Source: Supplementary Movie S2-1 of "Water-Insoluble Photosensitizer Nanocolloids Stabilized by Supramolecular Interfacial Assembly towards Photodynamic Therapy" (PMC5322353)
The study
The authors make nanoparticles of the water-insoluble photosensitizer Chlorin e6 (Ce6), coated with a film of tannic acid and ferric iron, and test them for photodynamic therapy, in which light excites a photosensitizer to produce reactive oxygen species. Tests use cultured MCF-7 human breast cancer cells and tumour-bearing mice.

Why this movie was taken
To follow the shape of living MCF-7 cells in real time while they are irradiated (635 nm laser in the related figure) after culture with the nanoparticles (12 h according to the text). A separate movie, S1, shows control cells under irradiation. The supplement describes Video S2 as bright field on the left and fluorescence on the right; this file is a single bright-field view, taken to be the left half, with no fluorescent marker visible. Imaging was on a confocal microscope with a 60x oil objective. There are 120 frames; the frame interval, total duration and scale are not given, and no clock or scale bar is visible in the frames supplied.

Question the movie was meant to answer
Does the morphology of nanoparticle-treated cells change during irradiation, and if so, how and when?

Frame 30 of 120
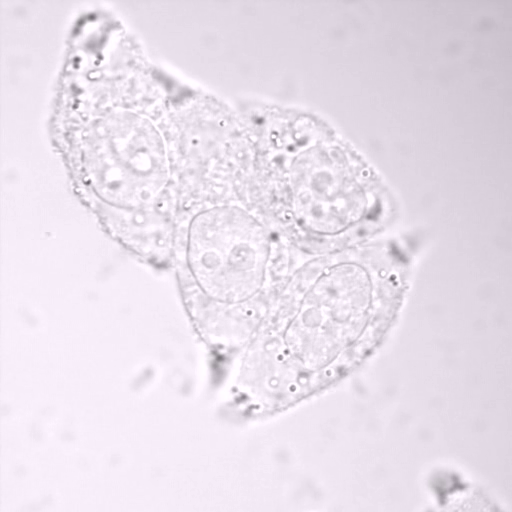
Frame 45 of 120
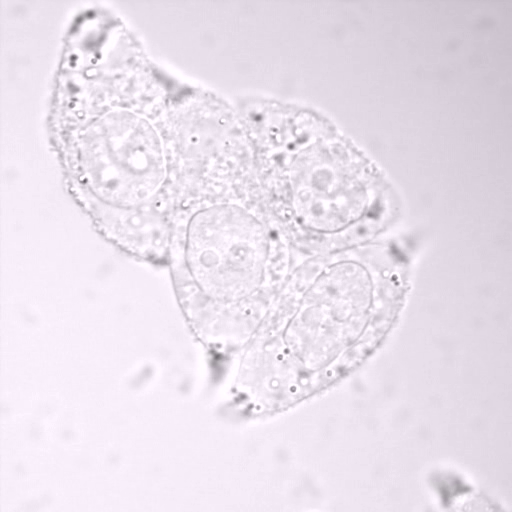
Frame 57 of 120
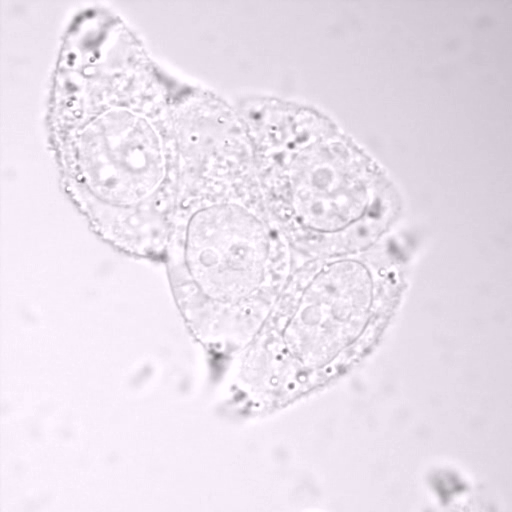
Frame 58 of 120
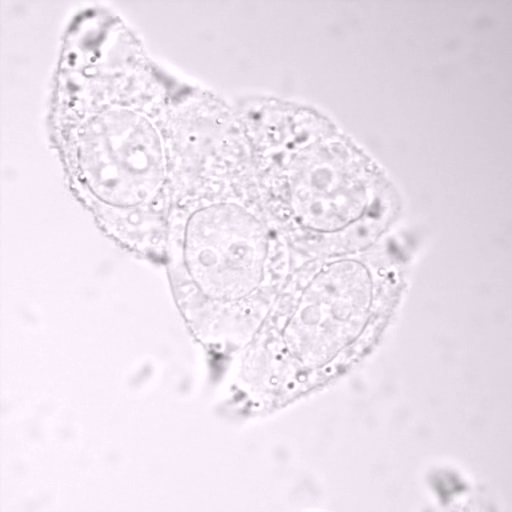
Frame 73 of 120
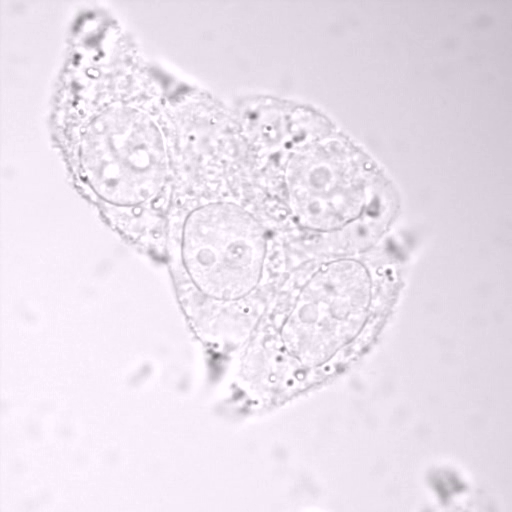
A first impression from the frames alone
Swollen cells give way one at a time, in a single frame step, while their neighbours keep swelling. The lower cell's free margin jumps inward between frames 44 and 45, and the upper-left cell's margins jump inward between frames 57 and 58. Neighbours and debris do not share these jumps, and contraction then slows down. The notes put the upper-left loss at about 8% of outlined area in one step. Established: photodamaged membranes can leak, and regulated volume loss or actomyosin contraction can also shrink cells. Inference: the suddenness favours a threshold event such as pore opening, tearing or release of surface tension over a graded response to light. Averaging over cells would hide such a step.

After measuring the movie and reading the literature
Light-damaged cells swell, then deflate one by one
In one cluster of four cancer cells loaded with a light-activated drug, all four swell and then deflate at different moments, two of them abruptly, and their blue cytoplasmic signal climbs at around or after those moments, which suggests but does not prove that the outer membrane gave way.

What could not be tested comes first. There is one treated field, no impermeant dye, no inhibitor, no known frame interval and one optical plane. The event is seen; its cause is inferred.

Cells loaded with a chlorin photosensitizer swell under light for tens of frames, then deflate at different times. This holds for 4 of 4 measurable cells; 2 of 4 do it abruptly. The reader's two jumps are real. Bright-field change spikes in the lower cell at frame 45 and the upper-left at 58, with still background and no repeated frames. Irradiated control cells (one movie) show no jump: 0.57 pixels at most, against 2.75.

In the companion movie S2-2, the same cells carry a membrane stain. The lower cell reaches 1.19 times its starting area and the upper-left 1.27, then they lose 2.7 and 4.2%, and 7.8 and 6.5%, in successive frames. Only 18% and 35% of the loss comes in the first step, so it is an abrupt start, not a single step. The 'debris' is a fifth cell's edge that pulls back at 51-52. The middle cell turns near 57 and the upper-right near 80, both gradually.

Is it membrane failure? In the two abrupt cells the margin stain brightens suddenly, as if a taut membrane went slack. Cytoplasmic blue is higher after the turn in 4 of 4 cells, and the upper-right cell stays flat while its neighbours climb. Against this, the blue dye crosses intact membranes; onset in the two abrupt cells is fitted about five frames before the jump; methods disagree by up to 13 frames; and the match of order (5 of 6 pairs) arises by chance 17% of the time. An early small leak followed by failure fits best, at about 70%. Contraction, or a change of height, is not excluded.

The paper reports swelling and membranes that 'even collapse'; Fig. 3B stops at a swollen frame, and neither text nor supplement times the deflation. The nearest known work, on photoimmunotherapy, already shows swelling by water entry, bursting and dye entry, and pyroptotic cells swell and contract after lysis. This is a new case of a known kind.

One lead remains: the middle cell's walls bow inward one frame before the upper-left gives way. It is one instance; chance gives 28%, and the lower cell's collapse set off neither touching neighbour promptly.

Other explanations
1. Stage step, dropped frame or global focus jump: about 1%. Different cells move at 45, 51, 57-58 and about 80; background is still.
2. Actomyosin contraction or sudden release of adhesion with the membrane intact: about 15%. Seen recoil and slackening fit it, and blue onset before the jump in LOW and UL means the blue rise need not be caused by the jump. It does not predict the later, cell-by-cell blue rise. Untested: no inhibitor.
3. Regulatory volume decrease through ion channels: about 6%. Too abrupt for UL; cells do not recover; untested.
4. Change of height or focal plane at constant volume: about 8%. One optical plane only. For it: nuclear blue in LOW falls from about 194 to 188 at its event and UL's nuclear outline grows about 3% at frame 58.
5. Graded damage without a threshold: fits MID and UR (2 of 4), contradicted by LOW and UL (2 of 4). Slower deflation in MID and UR may reflect support by neighbours or a smaller leak (inference).

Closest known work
Nearest: PMC5354669 (opened, passages read), near-infrared photoimmunotherapy. Same: light-triggered swelling, then rupture; it also shows water entry, a block by dextran, GFP loss and ethidium homodimer entry after rupture. Differs: agent and delivery.
PMC5732807 (opened, passages): single cells swell (mean +34% in one group at rupture), burst at free edges, volume then steady or decreasing.
PMC6294780 (opened, passages): pyroptosis; volume up to +50% before contracting again after lysis, with Sytox entry; other trigger.
PMC2939899 (opened, passages): chlorin e6 derivatives and red light make the membrane propidium-permeable in 3-4 min; no volume trace seen.
PMC8167089 and PMC10657445 (opened, passages): osmotic pore-driven bursting; NINJ1 activated by swelling; mechanisms untested here.
PMC11947162 (opened, passages): death spreading chemically by membrane contact.
PMC7644276: tried, unavailable.
Left as new: frame-by-frame timing of the sequence in one Ce6 nanoparticle-treated MCF-7 cluster, and movement of shared walls as each cell gives way. No new principle is shown.

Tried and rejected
Nuclear blue as a permeability gauge: about 18-37% of pixels saturated, so not used. Ce6 (red) loading as predictor of order: UR, brightest, turns last; UL, dimmest, turns third; no simple dose order in 4 cells, and red fades within about 40 frames. Nuclear area keeps growing 10-20% by the end with no clear step except about 3% in UL at 58; threshold- and brightness-dependent, so not interpreted. The two-slope blue changepoint gave LOW 36, UL 47, MID 56, UR 86; the smoothed threshold gave LOW 49, UL 57, MID 62, UR 86; the flat-then-rising fit gave 40, 53, 59, 82. For LOW the methods span 36-49, so blue onset cannot be tied to the jump. Probes at UL's top and lower-left and at MID's top hopped between edges and were discarded. Tile differencing in S1 was noisy from moving granules, so displacement was used.

